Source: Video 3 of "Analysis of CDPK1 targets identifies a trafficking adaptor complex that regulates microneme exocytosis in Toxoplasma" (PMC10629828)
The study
The authors look for proteins phosphorylated by the calcium-dependent kinase CDPK1 in Toxoplasma gondii, and study micronemes, the secretory organelles whose contents parasites release for motility, egress and host cell invasion.

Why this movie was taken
It is the inhibitor condition in a set of three (the others are DMSO then DMSO, and DMSO then zaprinast). Live intracellular parasites, grouped in a vacuole, express the integral microneme protein CLAMP endogenously tagged with mNeonGreen. They were pre-treated for 30 min with 3 µM 3-MB-PP1, a CDPK1 inhibitor, imaged for about 1 min as a baseline, then given 500 µM zaprinast, a phosphodiesterase inhibitor used to raise parasite calcium. Treatments and the moment of addition are not labelled in the two frames checked. One panel; the purple-to-yellow colours appear to be false colour for CLAMP-mNeonGreen intensity (not stated). Stills in the paper are maximum intensity projections. A printed clock runs from 0 to 185 s. Scale bar 5 µm.

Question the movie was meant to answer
How is the microneme signal distributed within the parasites over time, before and after zaprinast, when CDPK1 is inhibited?

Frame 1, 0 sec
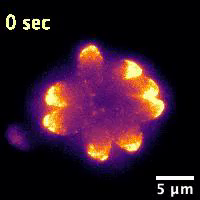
Eight *Toxoplasma* tachyzoites share one vacuole, arranged as a rosette with their apical ends outward and their posterior ends toward the centre; eight is what three rounds of division would give. CLAMP-mNeonGreen marks the micronemes, and it fills a cap about 3 µm wide at each outward-facing apex, fading toward the cell body. Single organelles are not resolved, so each cap is a packed population, and differences in brightness between caps may partly reflect tilt or overlap in a projection. The few faint specks nearer the centre could be stray micronemes or CLAMP in transit through the secretory pathway.

From other work, micronemes appear to be stored along the subpellicular microtubules near the apical polar ring and to pass through the conoid before fusing at the apical tip (PMC10294612). When cGMP signalling through PKG raises calcium, CDPK1 becomes active and micronemes release the adhesins and perforins used for motility, egress and invasion. Zaprinast triggers this pathway by blocking cGMP breakdown. Here CDPK1 has been inhibited for 30 minutes, so the test is whether a calcium rise can still redistribute micronemes without it.

At this baseline the parasites appear to be resting and intracellular: the rosette is intact, and the signal spreads broadly across each cap. The brightest caps are saturated in the display, so a concentrated point inside them could be hidden. Inhibition has not visibly dispersed the apical store.

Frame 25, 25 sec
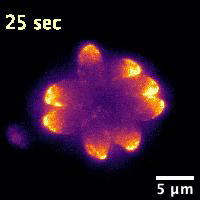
The parasites are still at rest, and their micronemes stay in the apical caps. All eight tachyzoites keep their places in the rosette, and no cap collapses to a point, spreads rearward or leaves its apex. This falls within the roughly 1 min baseline, so zaprinast has presumably not been added yet.

CLAMP signal does fall, gradually and in every parasite, with the cell bodies fading alongside the caps. Such a shared decline fits photobleaching of mNeonGreen better than secretion, which should drain the apex selectively; a small focus change could contribute. Later dimming will therefore have to be judged against this drift.

As the caps become less saturated, their internal pattern shows better: in one parasite, a bright strip runs back along one flank, as expected if micronemes line the cortex. Most of the specks near the centre have faded or moved out of view, so they may be mobile, but these frames cannot track them.

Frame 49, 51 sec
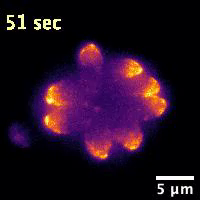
The tachyzoites remain at rest, and the apical stores show no sign of discharging. All eight keep their rosette positions, and CLAMP still spans each cap without concentrating at an apical point or moving toward the posterior. At 51 sec this is still probably the baseline, so up to here CDPK1 inhibition alone has not visibly redistributed the micronemes.

CLAMP signal keeps fading slowly across all the parasites, including their cell bodies, which again favours bleaching over secretion. The parasite set apart from its neighbours still shows the brighter apical rim around a dimmer interior that it has had since the start. A rim that persists this long fits micronemes lying beneath the pellicle better than a passing tilt or focus change.

The flank strip noted earlier waxes and wanes and is now diffuse, so it is weak evidence for a fixed cortical row. Faint specks also still appear near the centre, so they were not simply lost; small movements of these organelles or sampling in depth could explain both.

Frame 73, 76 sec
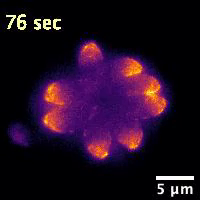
The micronemes still hold their broad apical distribution although the roughly 1 min baseline should now be over, so zaprinast has probably been added, at most about 15 sec ago. No tachyzoite gathers CLAMP at its extreme apex in a sustained way, and all eight stay in the rosette with no sign of motility or egress. This is what a block at CDPK1 would predict, but it is too early to exclude a delayed response, and this movie does not report calcium.

Within single caps the signal does shift. One parasite's bright apical patch evens out by about 64 sec while its cap keeps its shape, which suggests local microneme rearrangement or a change in focus more than discharge. Two neighbours stay brightest along the line where their caps meet, probably from overlap, and that line is sharpest near 64 sec.

The dimming briefly reverses at 57 sec, when total signal rises by about 7%, most clearly in the cell bodies, and a speck near the rosette centre sharpens. A shared rise like this points to a focus change, possibly from the disturbance of adding zaprinast, and not to new CLAMP. The gradual dimming then resumes, with no abrupt apical loss to suggest secretion.

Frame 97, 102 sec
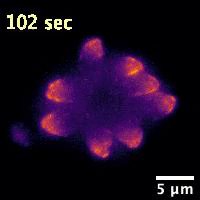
The tachyzoites begin to shift within the vacuole, while their micronemes stay in the apical caps. The rosette loosens for the first time: one parasite's apex advances about 1 µm outward and parts from its neighbour, and a pair on the opposite side spreads apart, mostly after about 89 sec. Neighbours separate by different amounts and directions, so stage drift alone cannot explain this. The timing, probably 20–40 sec after zaprinast, suggests weak residual movement or a change in vacuole or host cell shape. No parasite has left, so this is not egress.

CLAMP does not gather stably at any apex; one tip brightens at about 83 sec, then evens out. Several caps instead show brighter edges around dimmer interiors, consistent with micronemes beneath the pellicle, although tilting would also expose such rims. The bright patch between two touching caps disappears as they part, supporting overlap. Caps and bodies keep dimming together, so bleaching or a focus change remains likelier than secretion.

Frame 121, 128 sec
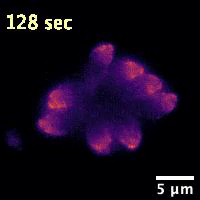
The parasites keep rearranging inside the vacuole, but their micronemes stay apical and nothing leaves. The rosette's ring loses its symmetry: one tachyzoite swings about 1.5 µm toward its neighbour, another shifts about 1 µm toward the parasite on its other side, and a gap widens between them. At roughly 0.05 µm per second, this is far slower than gliding in other work (about 1 µm per second or more). A faint body outside the rosette also moves about 1 µm, so vacuole or host cell deformation now looks likelier than parasite motility, though weak parasite movement remains possible.

In the swinging tachyzoite, CLAMP favours the front edge from about 108 sec, and a small bright tip forms in another by 128 sec. These could be slight apical enrichment or tilt; most caps stay broad. Caps and cell bodies keep dimming together, to about a third of the starting total, and the study's DMSO-only control has faded about as much by this time. Bleaching can therefore account for the loss without secretion, although a small release could be hidden within it.

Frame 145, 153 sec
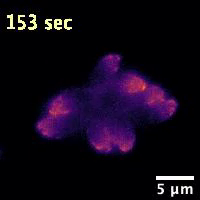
The vacuole is now compacting, and at least two tachyzoites hold a focal concentration of CLAMP at the apex. In one, a spot about 0.5 µm across is clear by 140 sec, strongest near 147 sec and still present at 153 sec, while the rest of the same cap stays broad. In one of the pair across the rosette, the small tip already present at 128 sec lasts through 153 sec and is also strongest near 147 sec. Probably a few micronemes have gathered at these tips, or turning has lined up the apex. Most caps remain broad, and the spots do not appear in all parasites at once, so any apical response under CDPK1 inhibition remains partial.

Three neighbouring parasites on one side shift about 1.5–2 µm toward the opposite pair, and the rosette shortens by roughly 1.5 µm. That pair hardly moves the same way, but its two members draw together by about 1 µm, so the cleft between them narrows. The faint outside body meanwhile moves away. Such grouped displacement fits host cell or vacuole deformation better than gliding, and no parasite exits.

One cap dims and narrows as it is drawn inward while the first focal-tip parasite holds its brightness, so tilt or focus, in addition to bleaching, now shapes intensity; neither change can be read as secretion.

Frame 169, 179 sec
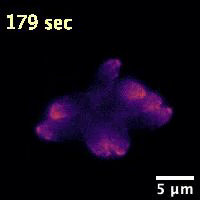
The vacuole keeps deforming, and the micronemes of most tachyzoites stay spread through their apical caps, about two minutes after zaprinast was probably added. The strongest CLAMP spot seen earlier weakens from 160 sec and leaves only a faint trace by 172–179 sec, so it was prominent for about 20 sec. That parasite did not build a stable apical cluster, and turning or brief gathering explains the spot better than a committed response.

Smaller bright tips appear in outlying parasites, one from about 166 sec and two others by 172–179 sec. These could be weak apical enrichment despite CDPK1 inhibition, but some of these caps narrow and change angle as the tips appear, so tilt is equally possible. In another parasite a bright line lies along the flank facing its neighbour at 160–172 sec, which is more likely overlap or cortical micronemes seen edge-on than apical gathering.

All eight tachyzoites shift roughly 0.5–1 µm in the same direction, suggesting host cell movement or stage drift. Within that shift, the two apices already drawing together close by about another 0.5 µm, so the vacuole also changes shape. No parasite exits, and dimming remains gradual, with no selective apical loss that would indicate secretion.

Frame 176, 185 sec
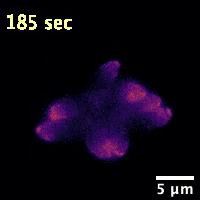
The tachyzoites end the movie inside the vacuole with most of their micronemes still spread through broad apical caps, roughly two minutes after zaprinast was probably added. Over these last six seconds the parasites barely move. CLAMP dims slightly again, and the cleft between the two neighbouring apices blurs further, so these parasites either press together or tilt.

The small tips in the outlying parasites do not build: one persists at similar strength, while the others soften or dim. They are thus weak evidence for microneme gathering, and a modest CDPK1-independent enrichment remains possible.

Across the recording, micronemes neither concentrate lastingly at most apices nor visibly discharge, and no parasite egresses. In the study's DMSO-then-zaprinast movie, nearly all caps draw into bright apical points between about 83 and 96 sec, and the rosette breaks up from about 115–128 sec, so the same stimulus works when the kinase is active. The contrast is what one would expect if CDPK1 is needed to bring micronemes to the apical tip after calcium rises. It fits other work in which CDPK1 inhibition strongly reduced zaprinast-induced egress (PMC10653799). One vacuole per condition without a calcium readout cannot prove it.

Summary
In *Toxoplasma*, other work shows that zaprinast blocks cGMP breakdown, so PKG signalling raises calcium. Calcium activates CDPK1, and micronemes discharge at the apex to drive motility, egress and invasion. Here CDPK1 was inhibited beforehand, and CLAMP-mNeonGreen reports where the micronemes are.

At 0 sec, eight tachyzoites form a rosette, each with micronemes in a broad outward-facing apical cap. The caps stay broad through the baseline (to about 60 sec) and, in most parasites, to 185 sec. From about 83–102 sec, probably soon after zaprinast, the rosette loosens. By 153 sec it has changed shape, ending about 2.5 µm shorter along one axis and about 1.5 µm longer along the other. Limited apical CLAMP spots appear in a few parasites at different times: one from about 128 sec, the strongest at 140–160 sec, and smaller tips in outlying parasites from about 166 sec. No parasite egresses. Signal falls to about a quarter of its start, in caps and cell bodies alike, with only a brief shared rise at 57 sec. The DMSO-only control fades as much, so bleaching explains the loss without secretion.

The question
Before zaprinast (0 and 51 sec), micronemes fill broad apical caps, sometimes brighter along the cortex, with faint specks near the rosette centre. After its probable addition (102, 153 and 185 sec), most still occupy these caps. In the companion DMSO-then-zaprinast movie, nearly all caps draw into bright apical points between about 83 and 96 sec, and the rosette breaks up from about 115–128 sec. That shared step is absent here; the spots at 153 sec and the tips at 185 sec are weaker, scattered and mostly brief.

The broad distribution is clear, and the contrast supports a need for CDPK1 in apical gathering, in line with work in which inhibiting CDPK1 strongly reduced zaprinast-induced egress (PMC10653799). Early display saturation, late dimming, tilt and defocus could still hide modest enrichment or secretion. Zaprinast addition is unlabelled, calcium is not reported, and this is one vacuole per condition.

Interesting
1. The vacuole changes shape although no parasite egresses (from about 83 sec to 166 sec). In the DMSO-only control the parasites shift about 1 µm as a block near 75–80 sec but keep their arrangement, so adding medium alone probably does not explain it. Deformation starts about when the caps gather in the zaprinast movie. Zaprinast may make the host cell contract, or parasites may retain CDPK1-independent movement. The deformation is clear, but its cause is uncertain. Test: label host membrane and actin, and compare inhibitor followed by DMSO, zaprinast on uninfected cells, and parasites with blocked actin or PKG.

2. A few tachyzoites show apical CLAMP spots, two of them together at 140–153 sec, but never all at once. Some micronemes may reach the tip without CDPK1, or with residual activity, but fail to accumulate. Confidence is low because tilt could mimic this and single caps in the faded DMSO-only control reach similar unevenness. Test: fast volumetric imaging with a conoid marker, calcium reporter and CDPK1 depletion.

3. CLAMP specks lie near the rosette centre at 0 and 51 sec. In other work, micronemes move between sister parasites through the residual body on actin (PMC6744512), so these could be organelles in exchange. The specks are visible, and the DMSO-only control also has them, but their identity is a guess. Test: actin chromobody, a second microneme marker, pulse-chase labelling and cytochalasin D.

